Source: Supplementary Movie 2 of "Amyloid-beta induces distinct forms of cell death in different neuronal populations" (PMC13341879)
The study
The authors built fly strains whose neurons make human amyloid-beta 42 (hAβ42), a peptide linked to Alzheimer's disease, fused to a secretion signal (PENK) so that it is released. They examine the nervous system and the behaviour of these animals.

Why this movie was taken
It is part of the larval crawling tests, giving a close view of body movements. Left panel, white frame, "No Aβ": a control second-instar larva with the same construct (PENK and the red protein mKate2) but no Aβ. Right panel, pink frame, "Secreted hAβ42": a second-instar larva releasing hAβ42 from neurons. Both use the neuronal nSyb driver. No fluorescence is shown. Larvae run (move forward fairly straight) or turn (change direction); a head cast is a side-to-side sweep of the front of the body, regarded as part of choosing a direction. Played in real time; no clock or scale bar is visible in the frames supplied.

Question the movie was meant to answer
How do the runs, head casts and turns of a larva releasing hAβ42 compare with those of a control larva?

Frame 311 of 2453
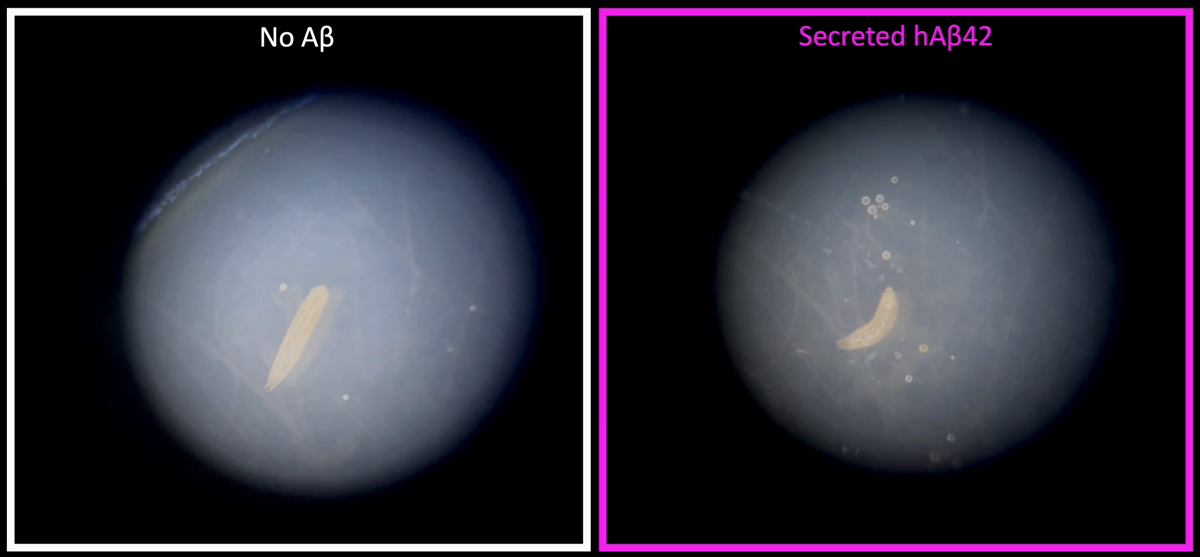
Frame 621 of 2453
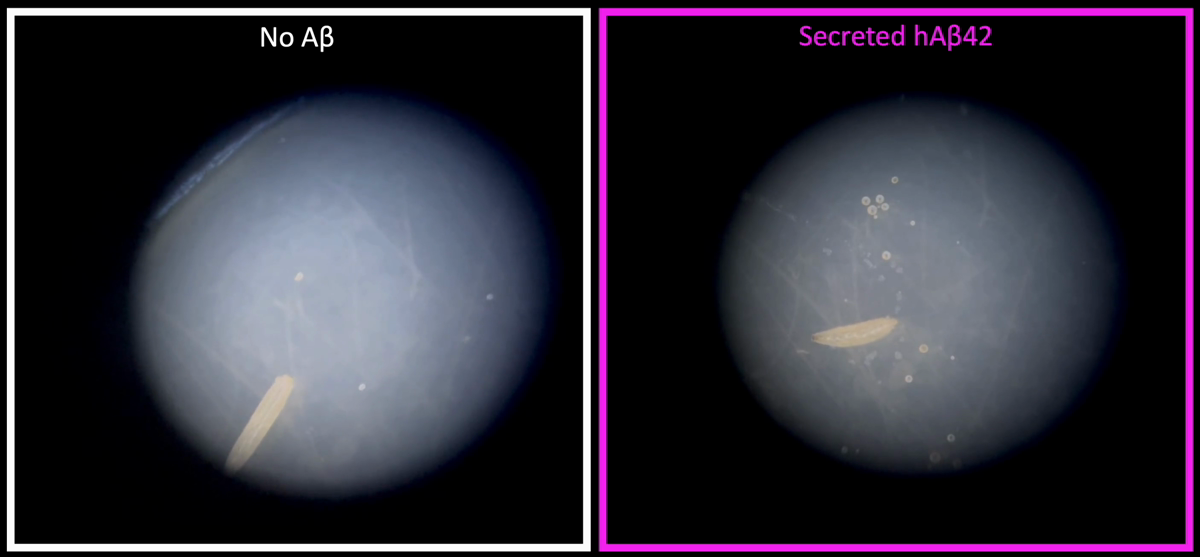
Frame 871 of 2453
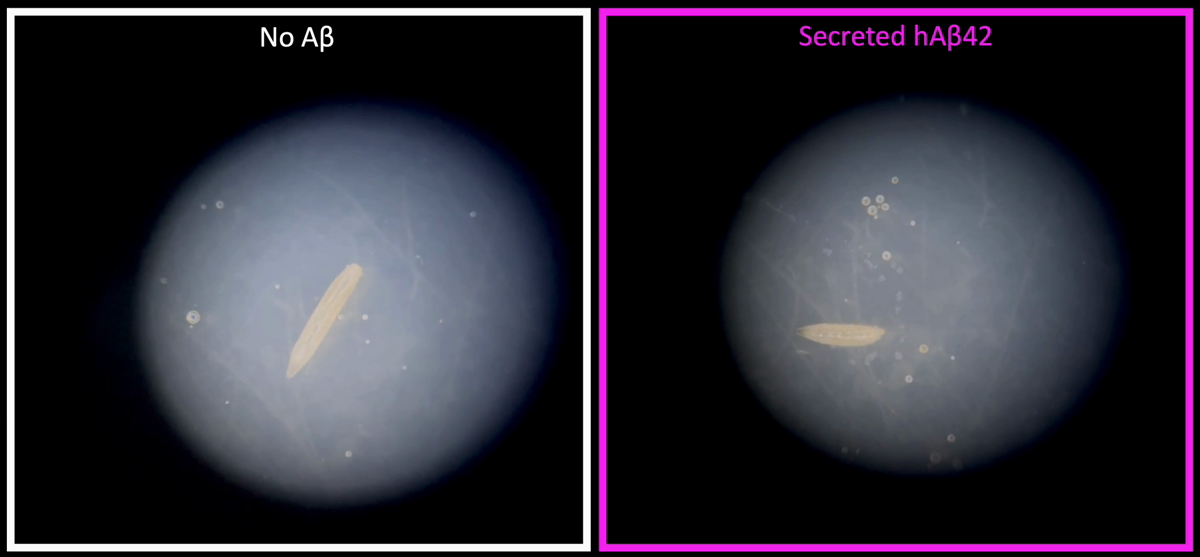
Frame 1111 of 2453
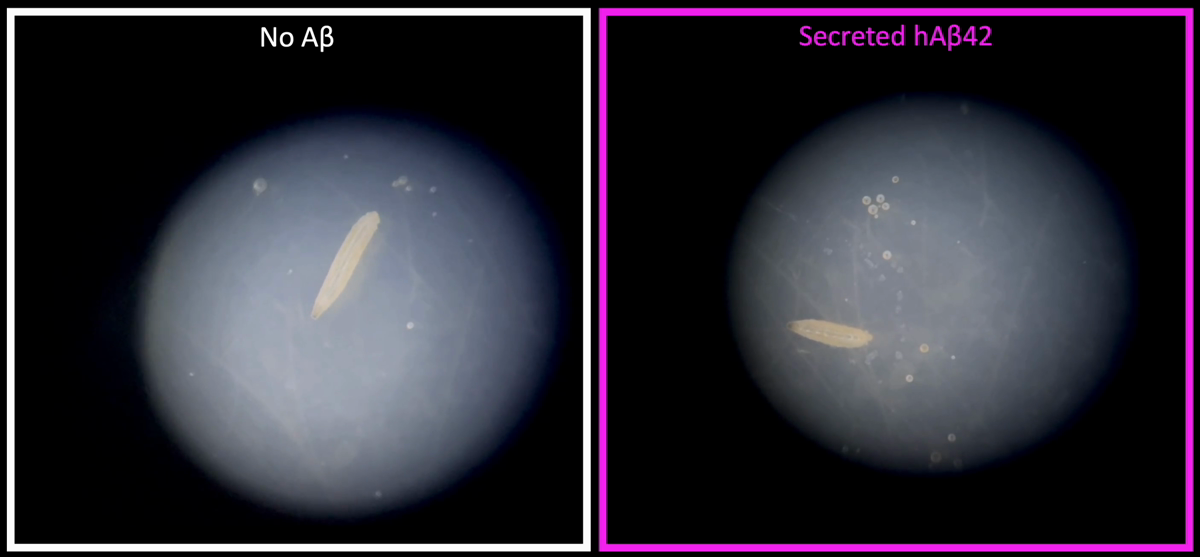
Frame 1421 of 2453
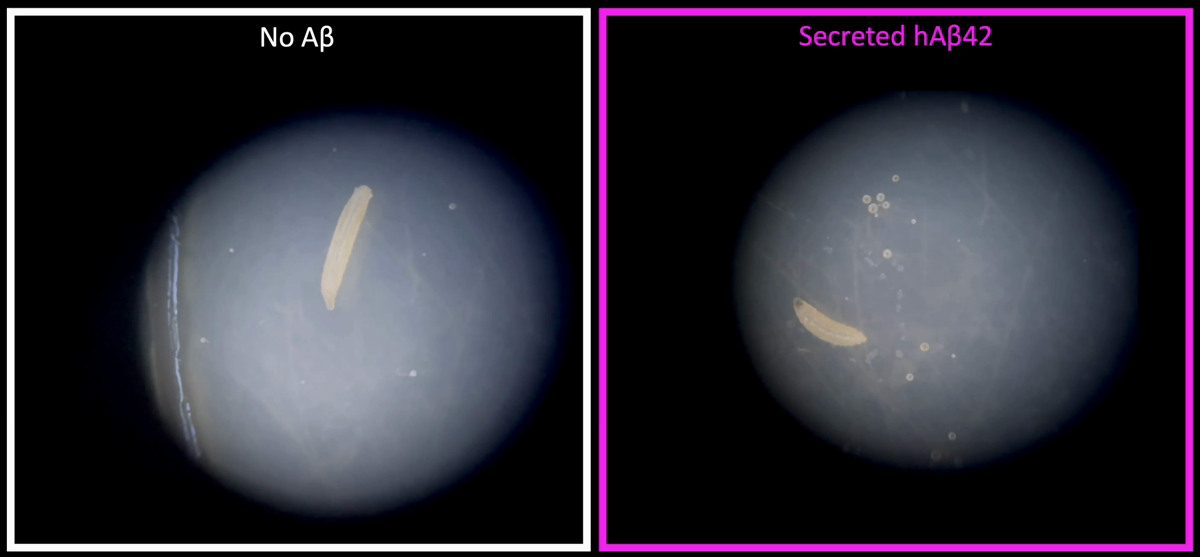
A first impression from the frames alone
Forward waves are slow, but a head swing keeps near-control speed. Seen: the hAβ42 larva's forward waves return about every 225 frames against about 65 in the control. Its tail pull takes 50-60 frames against 20, and the movement takes 80-90 frames to reach the front against 30-35. Yet around 1290-1330 its head crosses from one side to the other within about 40 frames. That is no slower than the control's comparable side-to-side swing, which lies between the sampled frames 1731 and 1821. Inference: a cooler dish, a mismatched playback speed or generally slow muscle should slow both behaviours. A selective loss points to circuits for segmental propagation, or to abdominal segments more than thoracic ones. Caveat: a swing needs few segments and might release stored bend passively, and only one hAβ42 swing is well timed.

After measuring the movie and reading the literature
Slow crawling waves, but fast head swings remain
In one amyloid-releasing fly larva, each crawling wave takes about three times as long as in one control larva, yet its two fastest sideways head swings match the control's fastest, so this animal is not simply moving in slow motion.

A crawling fly larva has two jobs: it pushes itself forward with a contraction wave from tail to head, and it sweeps its front end sideways to change direction. The first reader saw that in the larva releasing hAβ42 the first job is slow while a head swing is not. Measurement supports this for one larva of each genotype, with a limit.

Control waves return every 65 frames (31 tail pulls) and hAβ42 waves every 220 (9 tail pulls). The tail pull lasts 20 against 59 frames, and movement takes about 35 against 95 frames to reach the anterior trunk. Waves are slowed about threefold once under way, not merely started less often.

Head swings behave differently. Control swings reach 37°, 30° and 16° in 20 frames; hAβ42 swings reach 41°, 30°, 22°, 18° and 16°. Two of five match the control's fastest. Three do not, and the median is 0.75 of the control's. Even so, all five exceed the 12° expected if the control's best were slowed threefold. The best swing holds for three definitions of the head. Because events were picked by a speed cut-off, slow swings could have been missed in either animal.

Three of the five hAβ42 swings carry the head across the midline or add to an existing bend, so those are not release of stored bend. A playback error would change both behaviours equally and does not fit. Cooling is unlikely but untested. The hAβ42 head also makes more short forward jerks per wave than the control head, on a noisier track.

The proposed cause is not shown. Peristalsis and head sweeping are already known as separate programmes. Sensory feedback loss slows crawling about fourfold, some segmental interneurons alter speed without bending, and the isolated nervous system makes tenfold slower waves with turn-like activity at a normal frequency. Weak muscle, a small sick animal, poor grip or a searching state fit too: a swing moves few segments, while a wave drags the whole body.

The main caution is the animal. It advances roughly six times less per frame in body lengths, whereas Movie 1 and the group means differ about 1.7-fold.

The paper plots distance, speed and counts of casts and turns, and infers disturbed decision-making. I found no wave timing or sweep speed in what I read. What remains is a modest hint from one larva that head casts may accompany a failing run programme. Filming many temperature- and size-matched larvae, with a cooled control, would test it.

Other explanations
1. Mismatched playback or time remapping: would scale both equally. Does not fit as sole cause (0.03).
2. Cooler dish: expected to slow active swings too, but this is an expectation, not tested; temperature for this movie is not reported (0.1 as sole cause).
3. Passive recoil of a bent head: 1311-1341 crosses the midline and the bend grows to about +46° by 1381; 181-206 and 471-486 increase an existing bend. Contradicted for these 3 of 5 hAβ42 swings; the other 2 were not examined.
4. Weak muscle or a small, sick larva: swings need few segments and little load, waves drag the body. Not excluded (0.35). This larva is about 86 px long against 123 and advances about 6x less per frame in body lengths, against 1.7x in Movie 1 and Fig. 2D.
5. Behavioural state (searching, feeding-like head pecks) or poor grip: not excluded (0.3).
6. Abdominal against thoracic muscle difference: not separable here.

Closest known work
PMC3156121 (opened), nearest: wild-type larvae alternate tail-to-head peristalsis with asymmetric contraction of anterior segments for head sweeps. Same separation; no disease model, no selective slowing.
PMC3247229 (opened): silencing sensory feedback neurons slows crawling about 4-fold. Same slow waves; sweep speed not in the passages read.
PMC6805931 (opened): manipulating three Per+/TJ+ GABAergic interneurons per segment lowers crawling speed without changing body angle. Same dissociation of speed and bending; angle, not sweep velocity.
PMC4637366 (opened): isolated CNS waves about 10x slower, with turn-like asymmetric activity as frequent as turning in intact larvae. Fictive, no Aβ.
PMC3631234 (opened): sensory inhibition lengthens waves; chordotonal mutants turn more and crawl slower.
PMC4938655 and PMC4446794: openings only.
Left as new: unequal slowing of wave and head sweep in one hAβ42 larva. One search on Aβ and larval wave or head-cast kinematics returned no Aβ paper measuring both.

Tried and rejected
Against my reading: 3 of 5 hAβ42 swings are slower than the control's two fastest and the median is 0.75x; tail-to-anterior correlation is weak in hAβ42 (r 0.43); the speed deficit exceeds the group's.
Methods: a first registration locked to the fixed vignette and gave false reverse motion in the control; replaced by feature matching, which fails around 590-690 and stops at frame 2321 for the control. Frames 570-720 were excluded from control peak lists and 560-710 from swing lists, so the 6x travel ratio is approximate. Body length gave a clean control rhythm but a noisy hAβ42 one because the dark head tip is clipped. Flow outliers were masked; peak thresholds differed between panels.
Not run: a swing detector based on amplitude alone, and an explicit time-stretched control track; the threefold comparison is arithmetic. Frame rate is not given, so only ratios are reported.

